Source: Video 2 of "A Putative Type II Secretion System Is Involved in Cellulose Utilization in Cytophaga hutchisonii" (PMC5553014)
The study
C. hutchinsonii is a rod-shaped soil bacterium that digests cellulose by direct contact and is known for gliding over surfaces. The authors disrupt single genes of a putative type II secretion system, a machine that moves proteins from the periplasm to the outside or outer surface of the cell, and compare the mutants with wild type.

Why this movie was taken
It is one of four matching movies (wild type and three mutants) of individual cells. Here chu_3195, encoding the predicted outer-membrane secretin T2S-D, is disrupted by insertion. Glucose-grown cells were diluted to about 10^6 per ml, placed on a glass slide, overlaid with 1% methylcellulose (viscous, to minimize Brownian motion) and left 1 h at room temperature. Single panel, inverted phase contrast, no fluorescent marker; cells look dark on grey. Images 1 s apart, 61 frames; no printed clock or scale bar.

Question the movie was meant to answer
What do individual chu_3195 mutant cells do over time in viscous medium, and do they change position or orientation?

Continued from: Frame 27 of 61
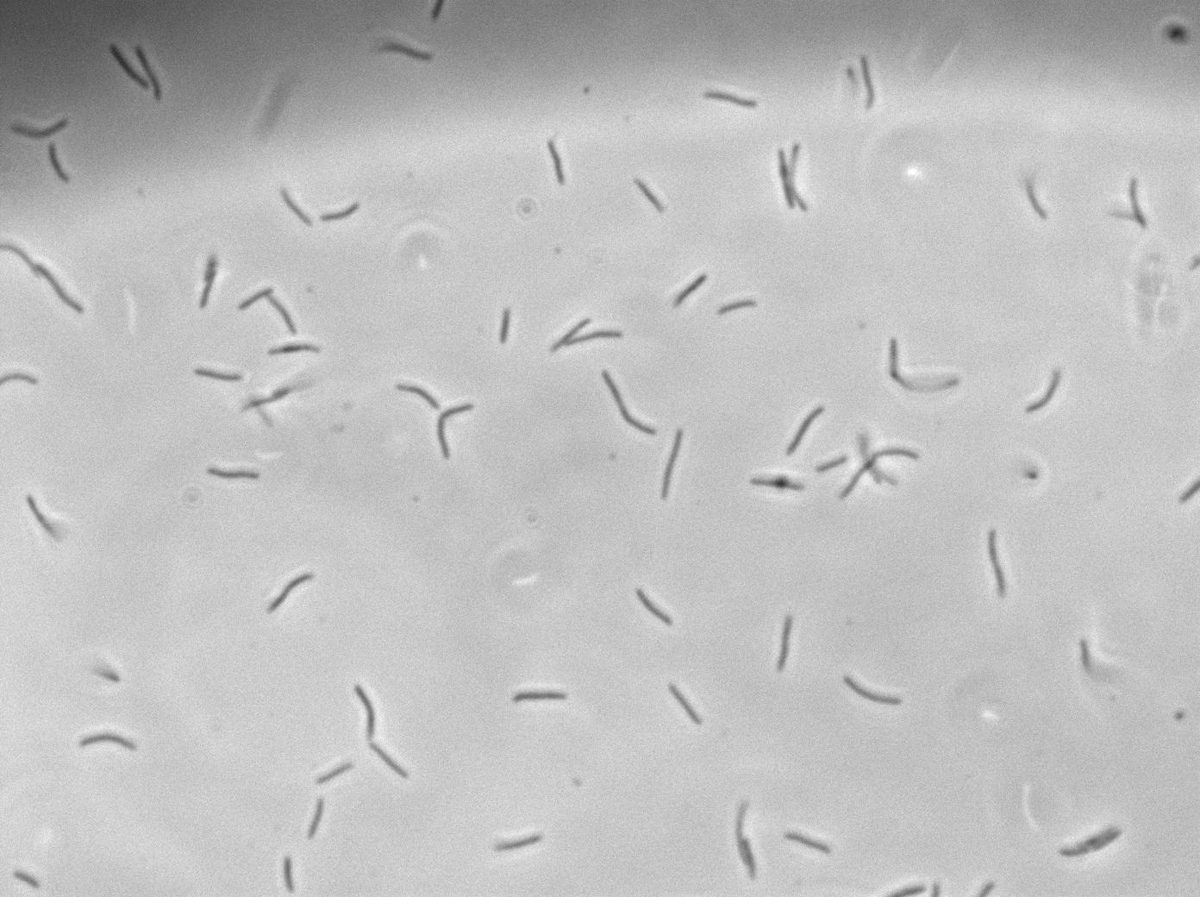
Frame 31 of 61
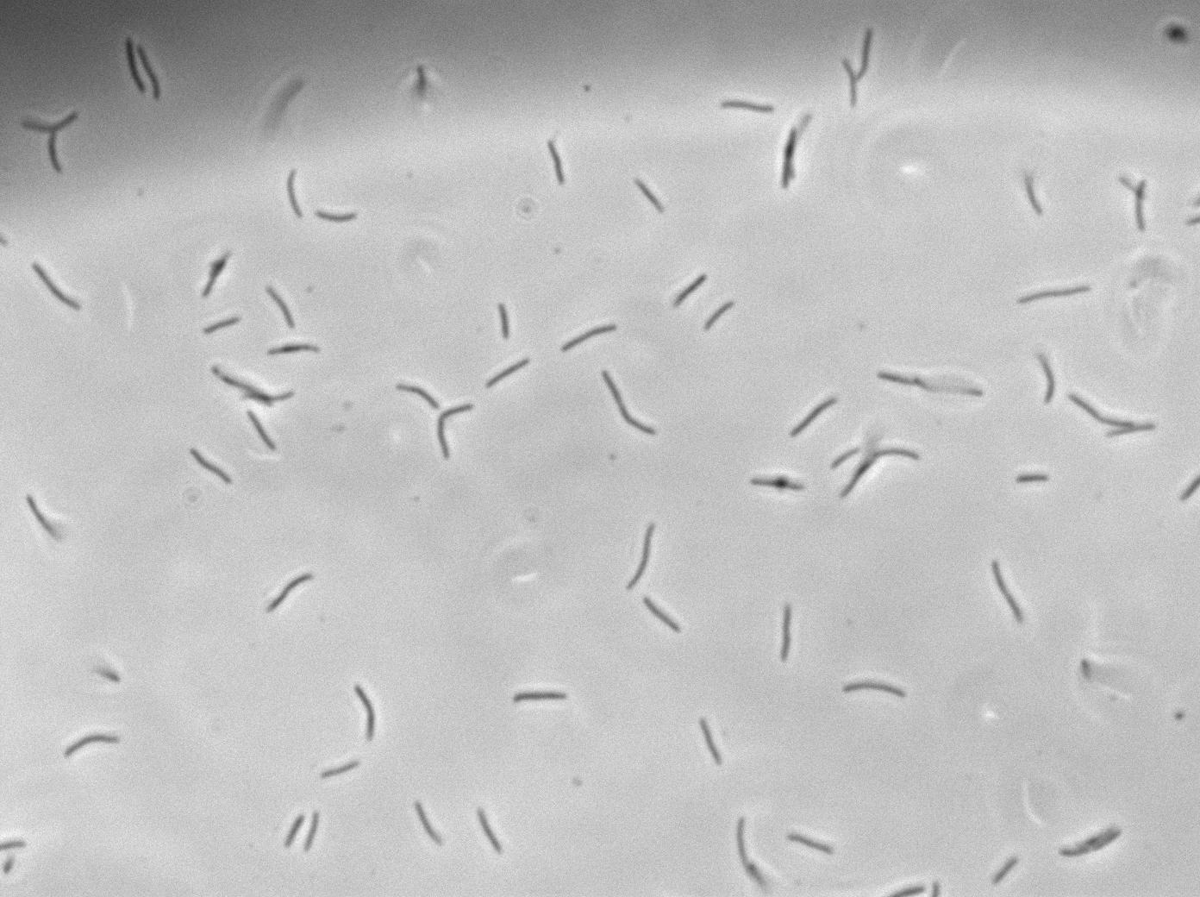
The long-upright mutant lies down flat, which settles the earlier question: it had kept hold of the glass by one pole. Its dot gains a tail, lengthens as a tilted rod, then sharpens into a short horizontal rod at the same spot. Probably more adhesins gripped along its length and drew it down. Near the top edge, a rod becomes steep and blurred within a second, probably lifting in the same way.

Gliding stays brisk. From the right edge, a long mutant travels nearly two body lengths in three seconds, while lower down an overlapping pair also advances leftward. The L-shaped pair opens almost into a line as its sharp arm foreshortens, then swings counterclockwise, so the joint is a pivot. Near the middle, one member of a V slides out end to end and leaves, and a lower curved cell flips from cup to arch, again fitting rolling. At the bottom, an isolated rod turns clockwise by about 70°. The kinked central cell remains fixed.

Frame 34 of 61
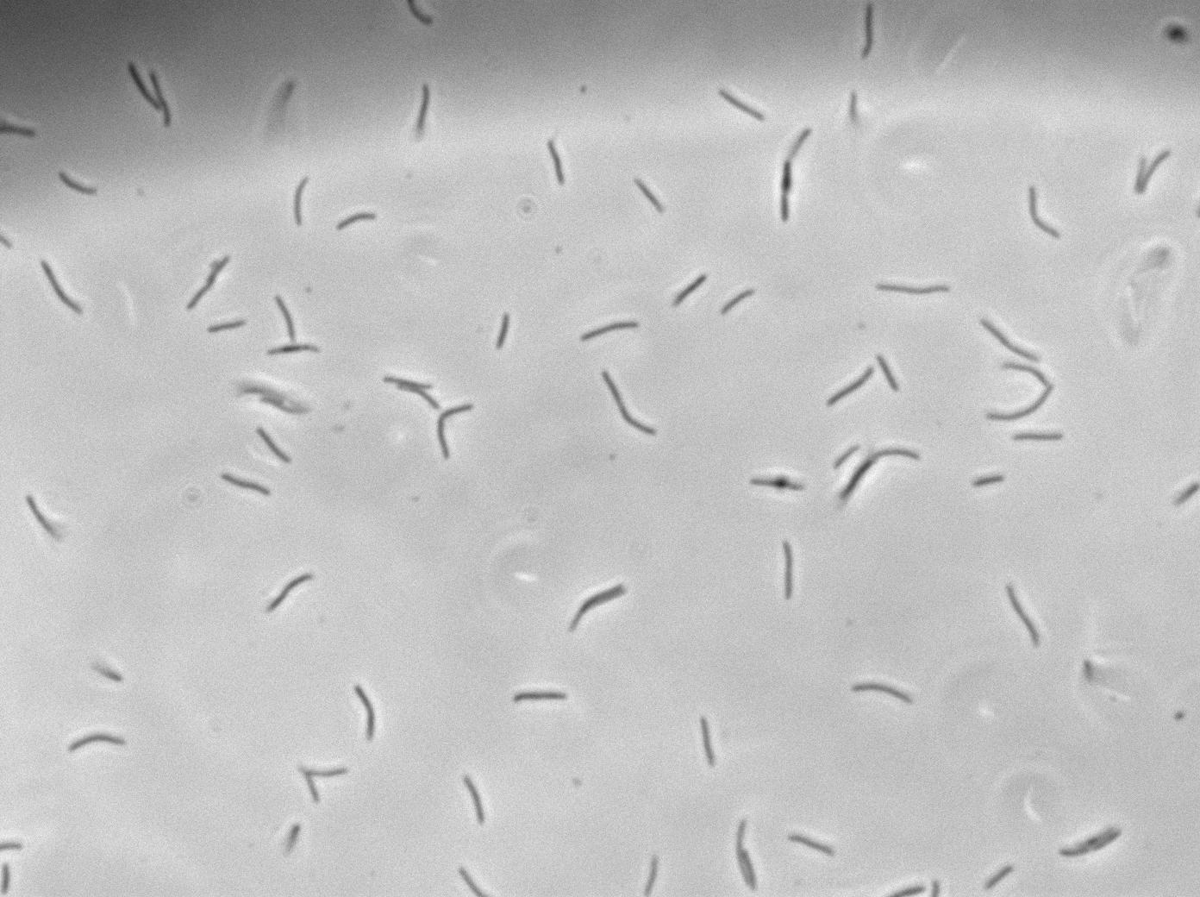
The mutant that stood on end for so long now glides. Once flat, it moves about one and a half body lengths leftward, mostly within the first second, so standing had not disabled its motor; probably only a pole had been gripping. Other lifts are equally reversible: the steep cell near the top edge lies flat within a second, and a tilted cell at the upper right settles as a bent rod. By contrast, a clump at the left blurs, probably lifting off the glass.

Gliding partners again reshuffle. At the right, a curved cell leaves its short neighbour, flips from arch to cup, which again fits rolling, and meets another curved cell as a C. Beside them, a long rod slides across that second cell and a former partner glides leftward. Near the middle, two cells cross as an X, then lie side by side, so one cell can probably climb over another without jamming. The kinked central cell stays fixed.

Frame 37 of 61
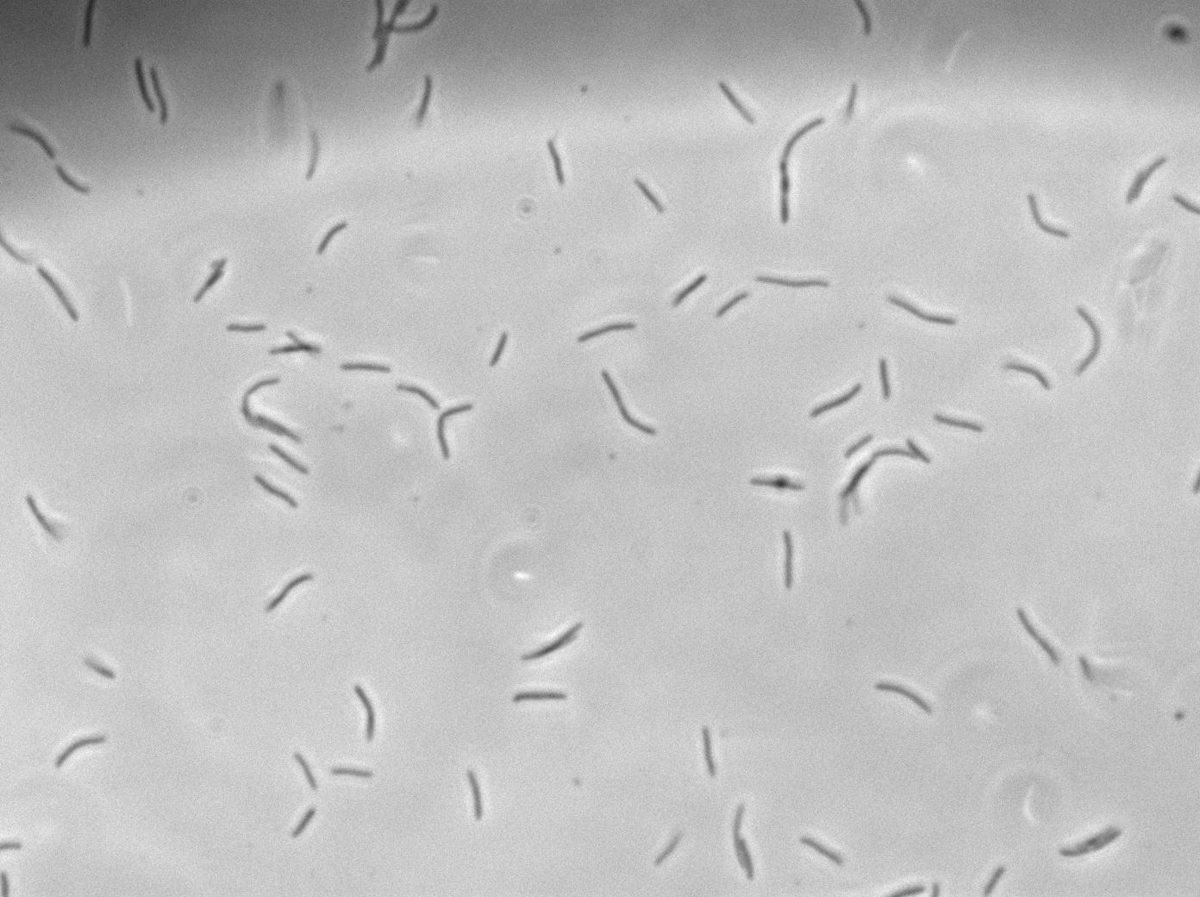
Gliding mutants hold a steady pace across open glass, and meeting a neighbour checks some of them but not all. At the right, a long rod travels leftward by nearly two body lengths in almost equal one-second steps. The mutant that had stood on end also continues leftward for well over a body length, then meets the arched cell of the group right of centre and crosses its tip. Meanwhile one half of the C-shaped pair crosses its partner and leaves the opposite way, again arguing against flow.

At the left, the blurred clump opens into a hook with one arm sharp, so its lift was partial and that arm has probably regained the glass. Nearby, a rod climbs across its partner, and another leaves its neighbour mainly in the final second. The crossed pair near the middle travels by about one body length while its two cells stay in contact. The kinked central cell remains fixed.

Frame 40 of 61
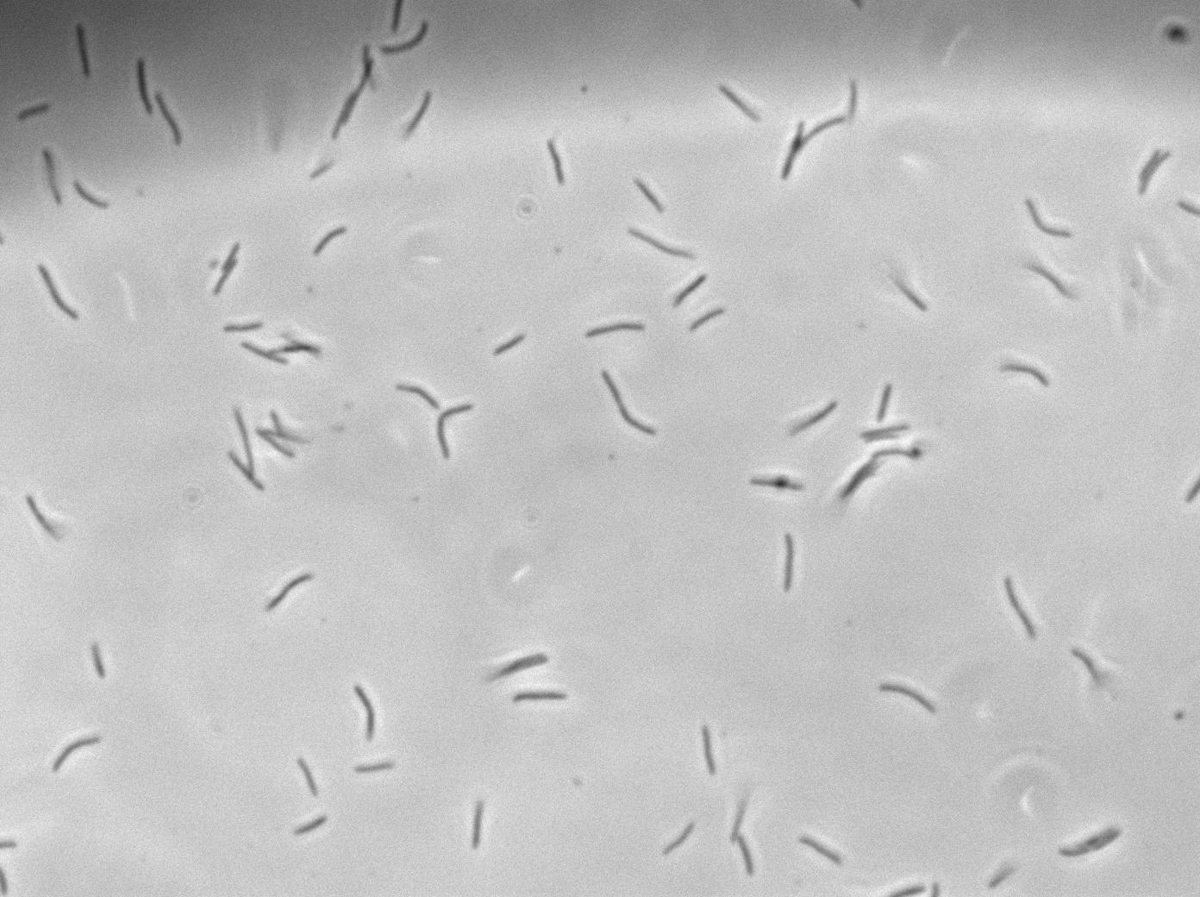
The mutant that had stood on end and then glided stands up again, so one cell can cycle between lying, crawling and standing. At the arched cell's tip, it swings steep within a second, then foreshortens to a dark dot in the next; probably one pole is held while the other levers upward. Above it, a long cell lifts one end out of focus within a second and stays tilted.

Gliding remains steady elsewhere. A long rod travels leftward nearly two body lengths in almost equal steps, even while skimming a pair of rods, so some contacts do not slow cells. Another rod moves about one and a half lengths left and comes to lie parallel to a short neighbour.

At the right, a curved cell flips from arch to cup as it glides away, again fitting rolling, then partly blurs. Clockwise turns predominate again, including in several isolated rods, with some counterexamples. The kinked central cell stays fixed.

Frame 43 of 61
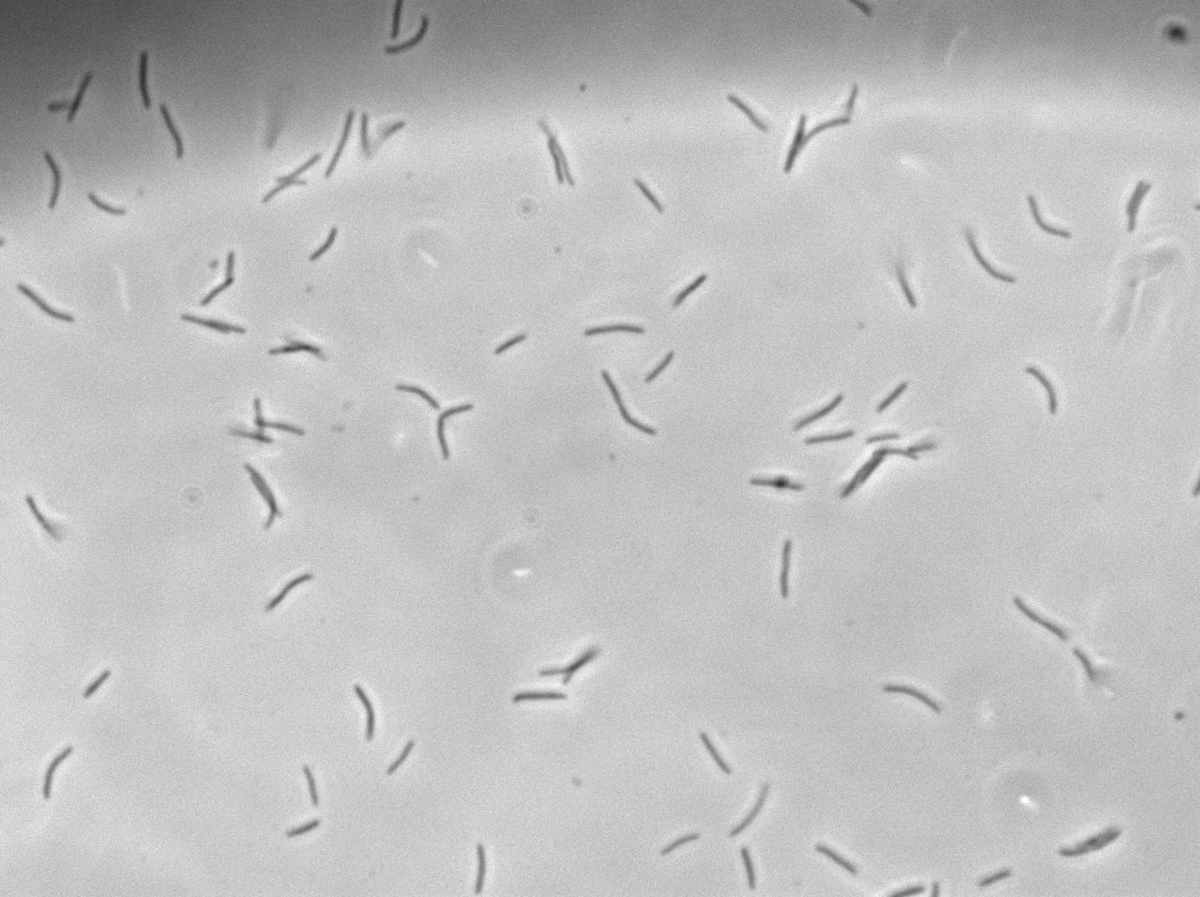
The mutant that had stood up a second time is tipping down again, so its raised state is reversible: the dot at the arched cell's tip gains a tail, then becomes a rod pointing away to the right, its far end still out of focus. One pole probably still carries most of the grip. Near the bottom, another lifted cell settles into focus.

Gliding stays steady. Near the top, the long rod covers more than one and a half body lengths leftward and overlaps another cell. At the right, a curved mutant briefly shows arch and cup outlines together, then glides on as a cup; the bend probably flipped during one exposure, favouring fast rolling over slow flexing.

In the lower middle, the two cells that had crossed and then travelled side by side open from a thick rod into a V, and the arms swing separately above a stationary neighbour. On the left, a V instead folds shut. Isolated cells turn both ways, so this interval adds little support for a clockwise bias. The kinked central cell remains fixed.

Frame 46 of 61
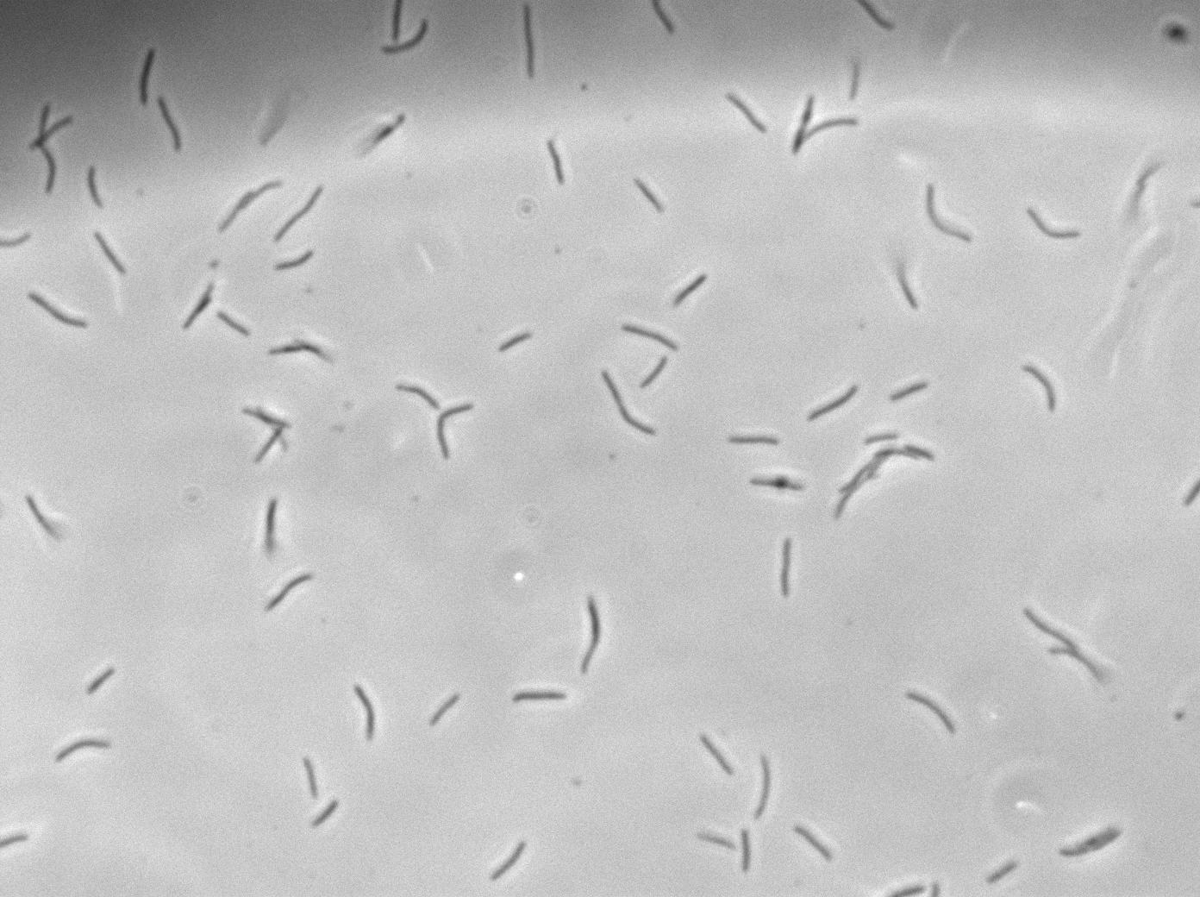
The mutant that has stood up twice now lies flat again: its raised end sharpens by the second second, and by the third it rests in focus along the arched cell's tip. Probably its grip has spread from one pole along its length.

Gliding mutants pass one another without stopping, so contact is often no barrier. Near the top, the long rod that had overlapped a short cell slides past it, covering about one and a half body lengths while that cell stays put. At the left, an overlapping pair parts: one rod moves away and turns clockwise by about 40°, while its partner barely moves. Beside the top cluster, a different rod leaves the tip of another curved cell and becomes steep and blurred, probably losing grip at one end.

At the right, a curved cell flips from cup to arch within a second, then back two seconds later as it travels, again fitting rolling. The V in the lower middle straightens into a steep arc, still joined.

Clockwise turns predominate again, including in several isolated cells, with a few counterexamples, so the modest bias regains support. The kinked central cell remains fixed.

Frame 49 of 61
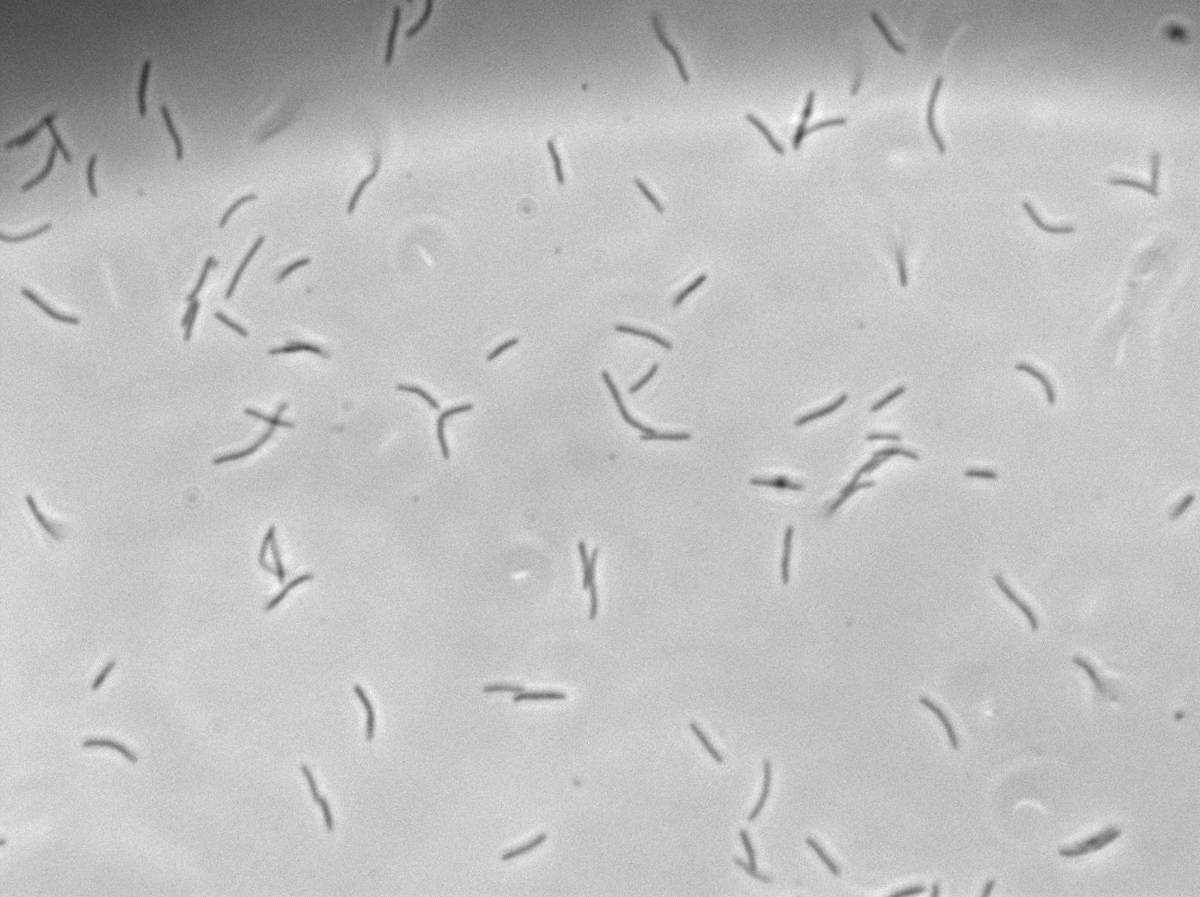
The mutant that has stood up twice glides again: it slips rightward out of the arched group and covers about two body lengths, so standing has again left its motor working. Others move independently in opposite directions. On the left, a rod travels up about two body lengths, passes a short cell and joins the upper clump, while close by one of an overlapping pair slides downward to another group. Near the middle, one rod runs leftward almost two body lengths to a curved cell's tip.

At the upper right, a curved mutant advances more than a body length and reverses its bend twice, again fitting rolling. Farther right, a blurred shape settles into a sharp V, probably as adhesins regain the glass. By contrast, the tilted rod beside the top cluster stays steep and fades further from focus.

The former V in the lower middle shifts upward together and its two cells cross again. Isolated cells turn both ways, giving the clockwise bias little support. The kinked central cell remains fixed.

